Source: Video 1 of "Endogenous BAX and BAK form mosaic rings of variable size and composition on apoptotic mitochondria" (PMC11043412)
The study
The authors use live- and fixed-cell STED super-resolution microscopy in cultured human cells to examine how the pro-apoptotic proteins BAX and BAK are arranged on mitochondria during apoptosis, comparing overexpressed with endogenous protein.

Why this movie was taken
It is the live recording of overexpressed BAX. Wild-type U-2 OS cells stably express the mitochondrial outer membrane marker Snap-OMP25 (silicone-rhodamine, blue) and were transiently transfected with Halo-BAX (BAX with an N-terminal HaloTag, labelled with Atto590, green). The caspase inhibitor QVD-OPh (20 µM) was present to keep apoptotic cells from detaching. Recordings began 4-12 h after transfection; time 0 is the start of the movie. Single panel, live STED; the cell at the upper right is non-transfected. The printed clock runs from 00:00:00 to 01:39:00 (h:min:s) over 28 frames, about 3 min 40 s apart if evenly spaced (the text says cells were imaged for up to 1 h). Scale bar 2 µm.

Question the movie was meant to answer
How do the distribution of BAX and the shape of mitochondria change over time in a cell overexpressing BAX, and how does this compare with a non-transfected neighbour?

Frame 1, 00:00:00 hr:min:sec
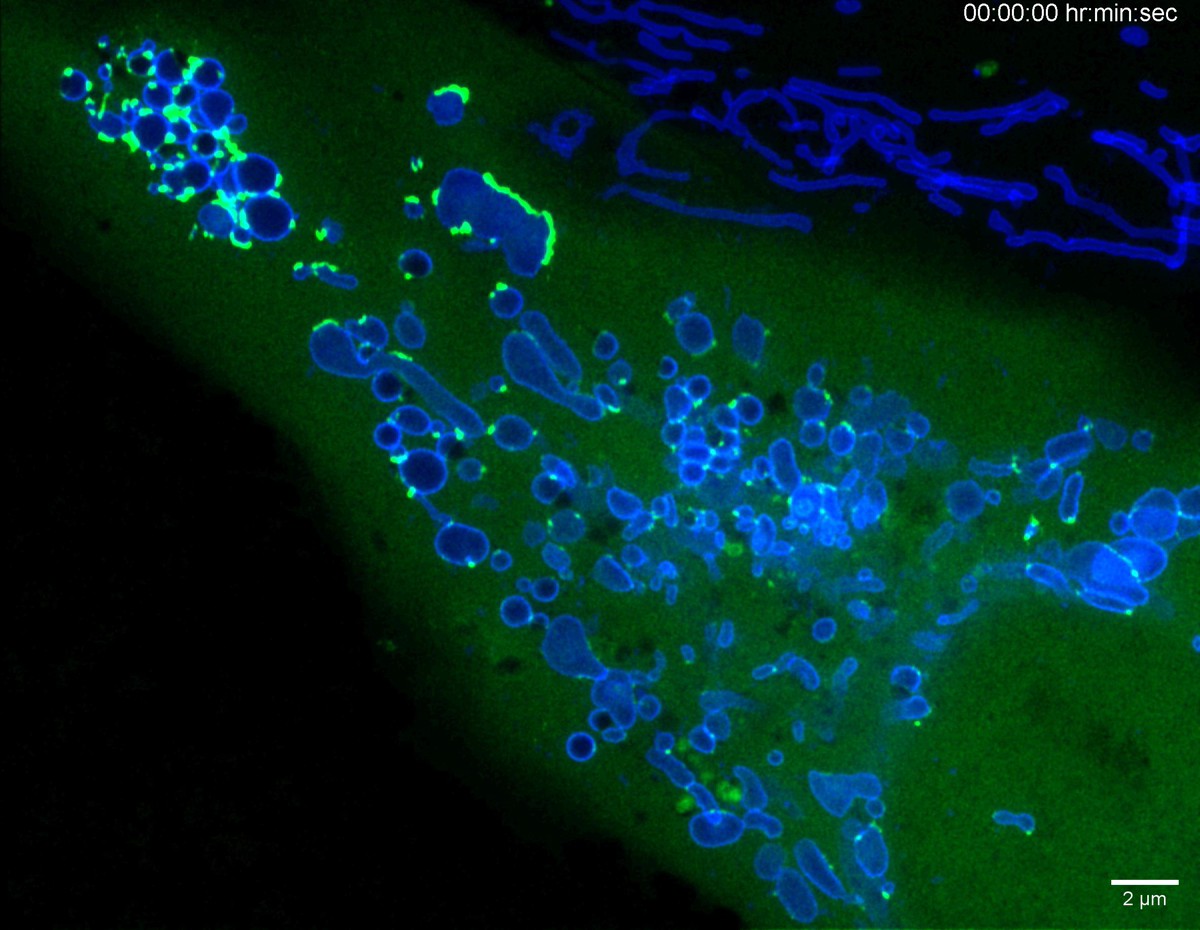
The transfected cell is already in the BAX-driven phase of apoptosis, with mitochondria at different stages. In healthy cells, BAX is mostly cytosolic, and BCL-2-family survival proteins help keep it from accumulating on mitochondria. Once activated, it inserts into the outer membrane, oligomerizes and opens pores that release cytochrome c, which leads to caspase activation. Here QVD-OPh blocks caspases, so the cell should stay attached while the upstream mitochondrial steps proceed. The movie asks how overexpressed BAX redistributes and how mitochondrial shape follows.

Halo-BAX still fills the cytosol as a large diffuse pool, but some has gathered into bright patches on the outer membrane. Mitochondria near the tapered end of the cell carry the heaviest deposits, including a long, uneven band along one swollen organelle; those deeper in carry mostly small spots, often where neighbours touch. Snap-OMP25 outlines spheres and bloated sacs, so the network has broken up and swollen. The untransfected neighbour keeps slender tubules despite carrying the same marker, which argues against OMP25 or the caspase inhibitor alone causing this. Its endogenous BAX is unlabelled, so the lack of signal there is uninformative. Clustering probably accompanies membrane permeabilization, but no release marker is present to show it.

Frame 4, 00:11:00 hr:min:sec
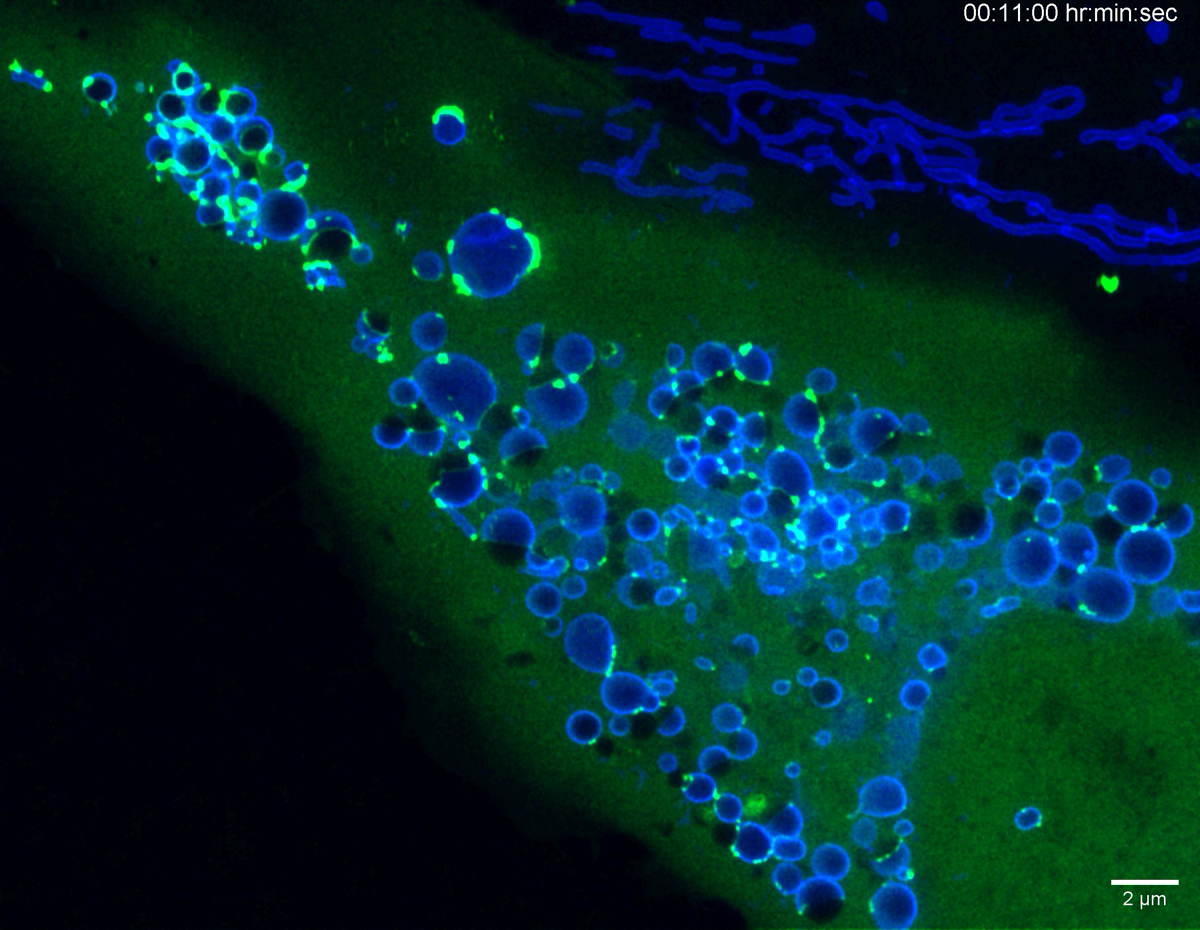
The transfected cell's mitochondria go from fragmented and swollen to almost uniformly spherical within 11 minutes, as BAX assembly spreads into the mitochondria deeper in the cell. The large organelle with the long BAX band first pinches at its waist, then rounds up, and its BAX ends in several thick patches, so deposits can be remodelled as the membrane changes shape. Rounding probably reflects osmotic swelling and loss of the inner architecture that kept these organelles elongated.

More mitochondria now adjoin round compartments that exclude cytosolic BAX and lack OMP25 over part of their edge, often with BAX clusters where the OMP25-lined membrane ends. At the tapered end, BAX also traces rings up to about 0.9 µm across around dark lumens inside OMP25-lined spheres; these are probably similar openings seen face-on. In other work, BAX/BAK pores widen until the inner membrane is extruded into the cytosol (PMC6120664); that is my best guess here, though without an inner-membrane or matrix marker, adjacent vacuoles remain possible. The neighbour's mitochondria move but stay tubular, while Halo-BAX still fills the transfected cell's cytosol, leaving a reserve for further recruitment.

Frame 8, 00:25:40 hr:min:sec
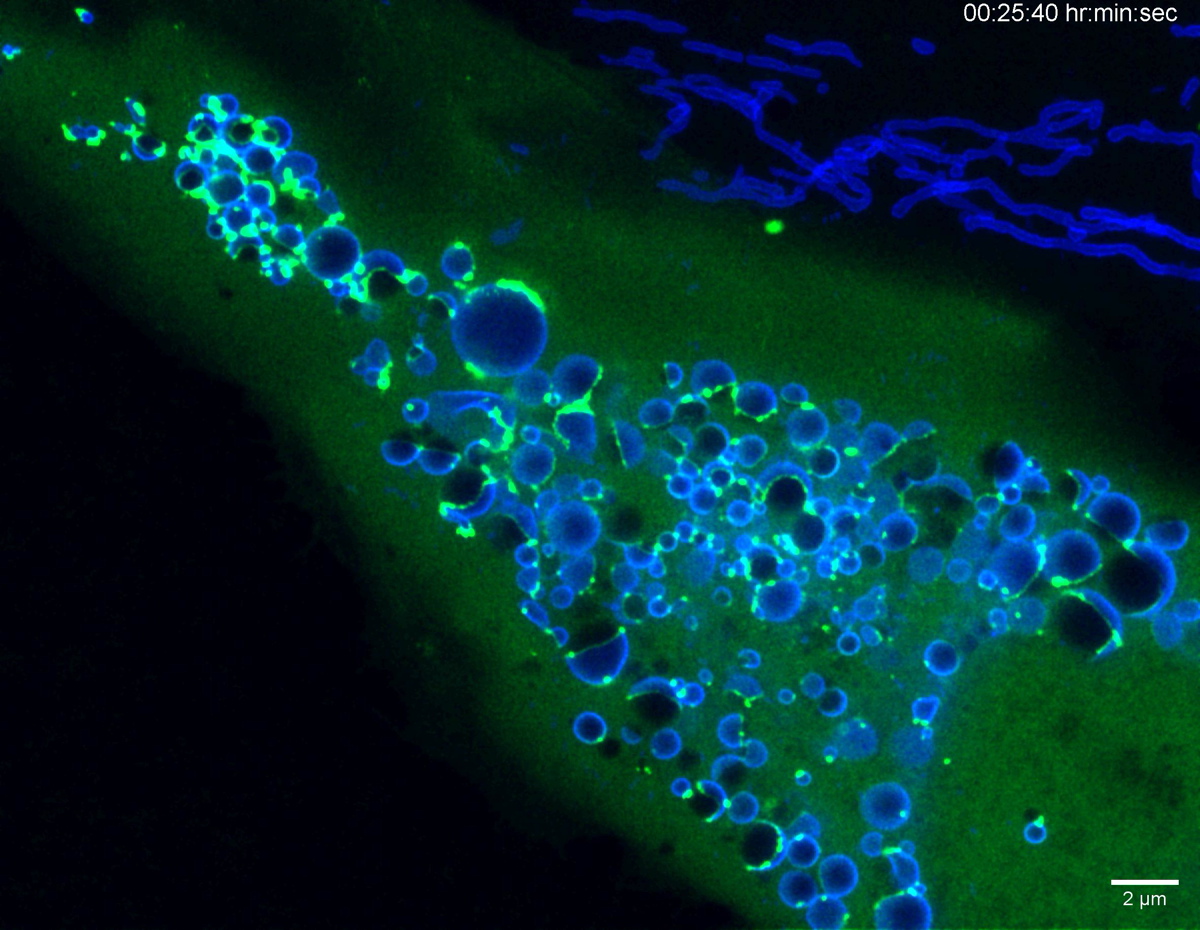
Mitochondria are now opening one after another: their outer membrane retreats into caps and crescents as the compartments that exclude Halo-BAX enlarge beside them. In the group nearest the nucleus, OMP25-lined spheres that were nearly whole now flank large dark compartments, some reduced to thin shells around one side. A large sphere nearer the tapered end gains such a compartment by about 15 minutes; by 25:40 the compartment has gone, leaving a flattened OMP25 sac with a folded BAX border, so collapse has already begun. The coupling of growth to outer-membrane retreat weakens the adjacent-vacuole explanation and favours inner-membrane herniation, though that membrane remains unseen.

BAX forms strings and arcs along the boundary between cap and dark compartment. At the tapered end, complete rings about 0.9 µm across encircle dark lumens, then narrow, thicken and buckle within roughly 10 minutes. In other apoptotic cells, elongated and arc-shaped BAX assemblies mostly proved to be rings around areas lacking outer-membrane proteins (PMC4755111), so many arcs here are probably rims seen edge-on. Assembly alone does not set the timing: the very large sphere with thick BAX caps stays closed in this plane while swelling from about 2.4 to 2.9 µm. Cytosolic BAX persists, and the neighbour stays tubular.

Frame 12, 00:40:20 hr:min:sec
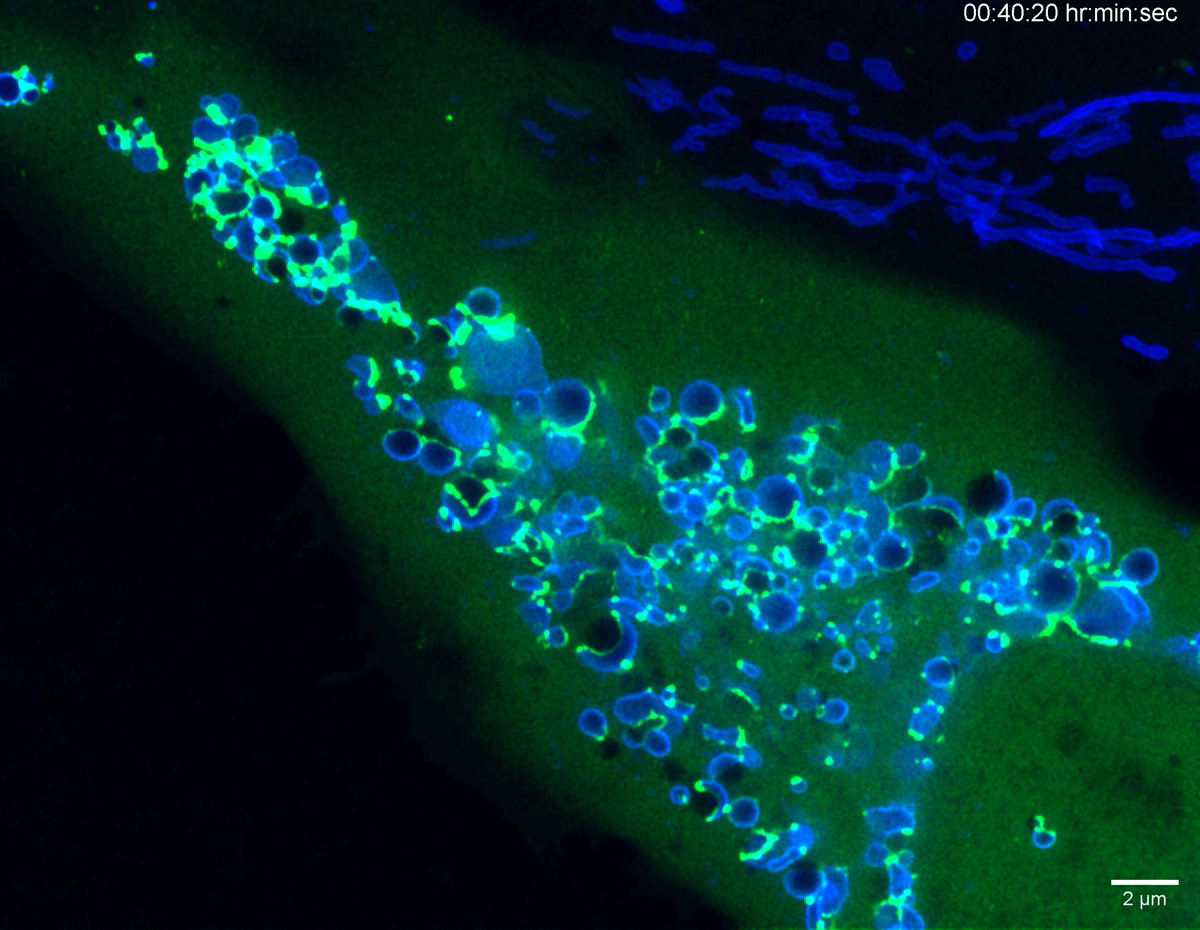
Collapse now spreads to the largest opened mitochondria. Beside the nucleus, the largest compartment excluding Halo-BAX stays distended until about 33 minutes, then shrinks within about 7 minutes as its BAX-lined border buckles, leaving a flattened, crumpled OMP25 sac with a BAX band. Another, toward the tapered end, narrows to a wedge edged by a bent BAX string. Probably the herniated inner membrane ruptures or deflates; in other caspase-inhibited cells, extruded inner membrane does become permeable (PMC6120664). Tilting out of the thin optical section could contribute. The very large sphere also loses its dark lumen late, but its filled OMP25 disc could be a grazing section through its surface.

Other openings stay distended, so the organelles remain unsynchronised. At the cell's edge facing the neighbour, one mitochondrion already open at 18 minutes shows a smaller dark compartment at 29, then a larger one with a thinner OMP25 cap by 40; this wavering probably reflects turning of the organelle rather than resealing. BAX spots deeper in the cell thicken into strings and arcs, suggesting continued recruitment or merging of clusters, while cytosolic BAX persists. The neighbour's mitochondria remain largely tubular, with only one or two compact spheres.

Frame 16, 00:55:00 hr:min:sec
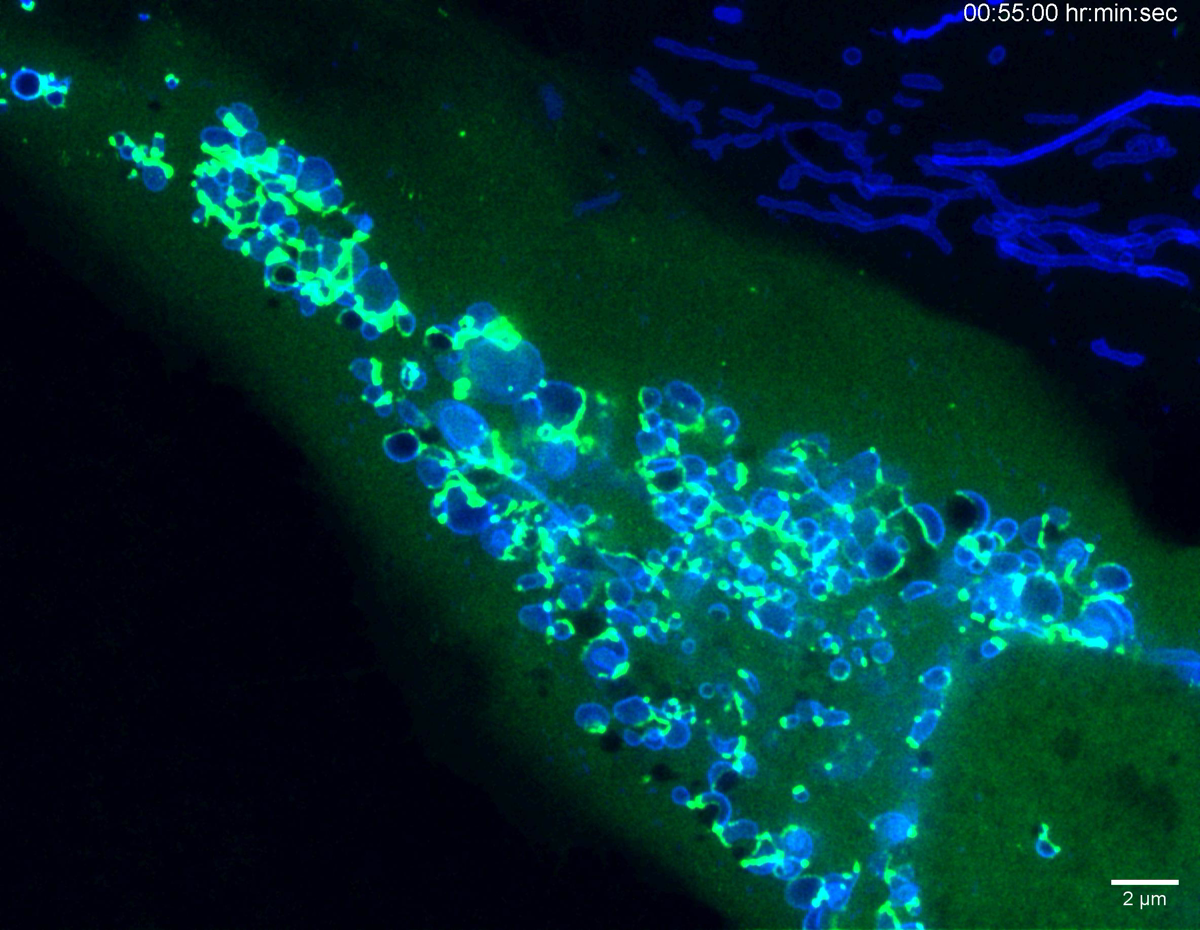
The balance has shifted from opening to collapse: fewer compartments excluding Halo-BAX remain, and many mitochondria are now compact OMP25 bodies carrying BAX ribbons. On the side of the cluster away from the neighbour, a large dark compartment shrinks around 44-48 minutes; its BAX border buckles into a zigzag, and the OMP25 remnant then rounds up. The wedge described earlier also closes into a round body, and its bent BAX string turns into a closed loop at 44-48 minutes before folding, as expected of a ring-shaped rim first seen edge-on. The membranes probably lose the pressure or contents that held them stretched, although sectioning could exaggerate some cases.

Collapse is not universal. Near the cell edge facing the neighbour, one compartment stays distended while its OMP25 cap thins to a crescent. Next to it, a BAX arc hugs another crescent, and thin, branching BAX threads become visible between adjoining compartments, probably following their shared borders. Assemblies elsewhere thicken and lengthen, consistent with recruitment or merging, while much cytosolic BAX remains. The cell's margin facing the neighbour has drawn back by about 0.7 µm, an early sign of retraction. The neighbour keeps slender tubules but gains a few small OMP25 rings, so mild imaging stress is possible there without opening or collapse.

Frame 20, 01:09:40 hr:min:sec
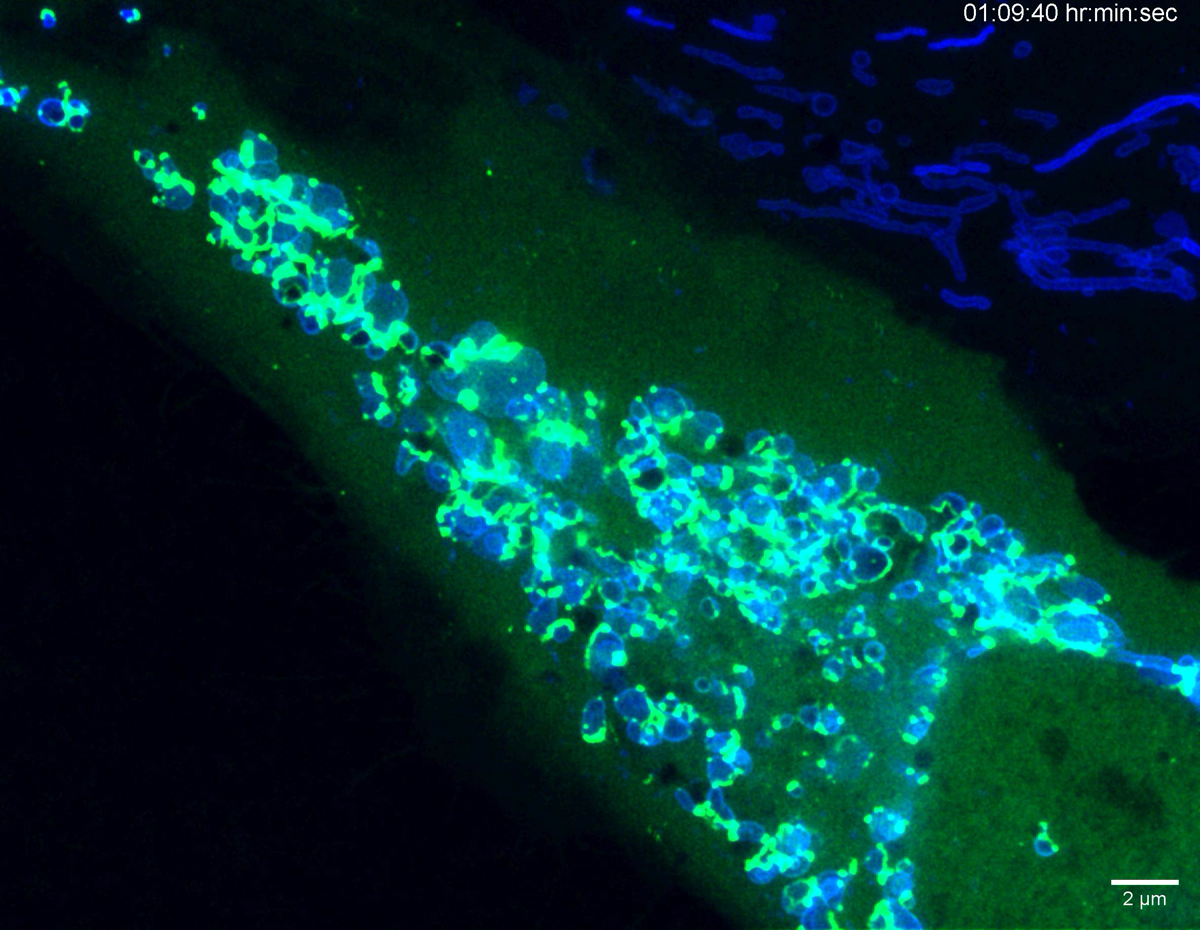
The last large opened mitochondria facing the neighbour are now collapsing, so even the holdouts follow the same course. The thin OMP25 crescent there still cups a distended compartment at about 62 minutes, which shrinks by 66 and is nearly gone by 70, leaving a crumpled remnant with a zigzag BAX border. Next to it, the other crescent rounds into a fuller body while keeping its BAX arc. Loss of the force stretching the membrane would explain both. The cell's margin there sharpens and draws back by another half micrometre or so, so the cell is retracting slowly, although a small focal shift may contribute.

BAX strings thicken into broad, often continuous bands throughout the cluster, probably through recruitment and through merging of assemblies as remnants crowd together. BAX oligomers elsewhere also keep growing through apoptosis without an apparent size limit (PMC8901441). Cytosolic Halo-BAX has dimmed by roughly a fifth since 33 minutes while the nuclear signal changes by less than a tenth; this fits modest transfer into assemblies, though changing cell thickness and out-of-focus signal could contribute. Some dark compartments persist, including one sphere bordered by a BAX arc. The neighbour's mitochondria rearrange and many stay tubular, but about four or five are now rings and some tubules are wider; none forms a crescent.

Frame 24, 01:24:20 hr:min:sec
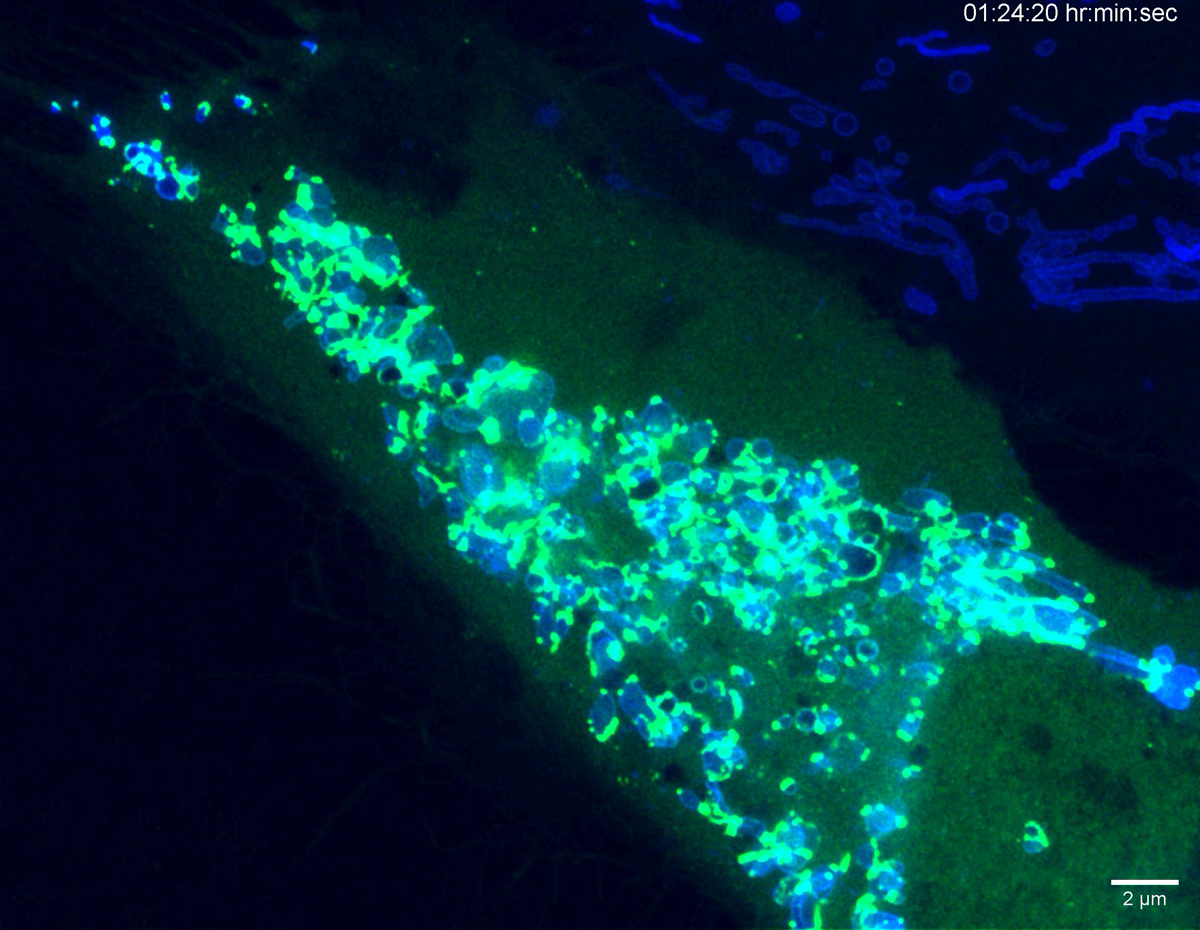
The transfected cell is now clearly shortening along its long axis, and its mitochondria are carried with it. The dense tapered-end cluster moves a little over 2 µm toward the cell body and the most distal group about 4 µm, in steps growing from 0.7 to 1.5 µm, while those beside the nucleus shift only slightly, some in the opposite direction; uniform stage drift would not produce this gradient. The margin facing the neighbour also keeps drawing back. Fine strands near the tapered tip resemble retraction fibres. Contractility or weakening adhesion could drive this; with QVD-OPh present, caspase-driven contraction is a less likely cause.

Mitochondrial remodelling has slowed: the remnants mostly keep their shapes but pack closer together, and BAX bands look more continuous, partly from crowding. The bright BAX area still grows, but more slowly than before. One dark compartment still persists beside a thick BAX arc, so collapse is not complete. Cytosolic Halo-BAX is only slightly dimmer than at 70 minutes.

The neighbour keeps many tubules, but has about six rings and several wider profiles. Mild imaging stress is possible, though no crescent-shaped opening appears there.

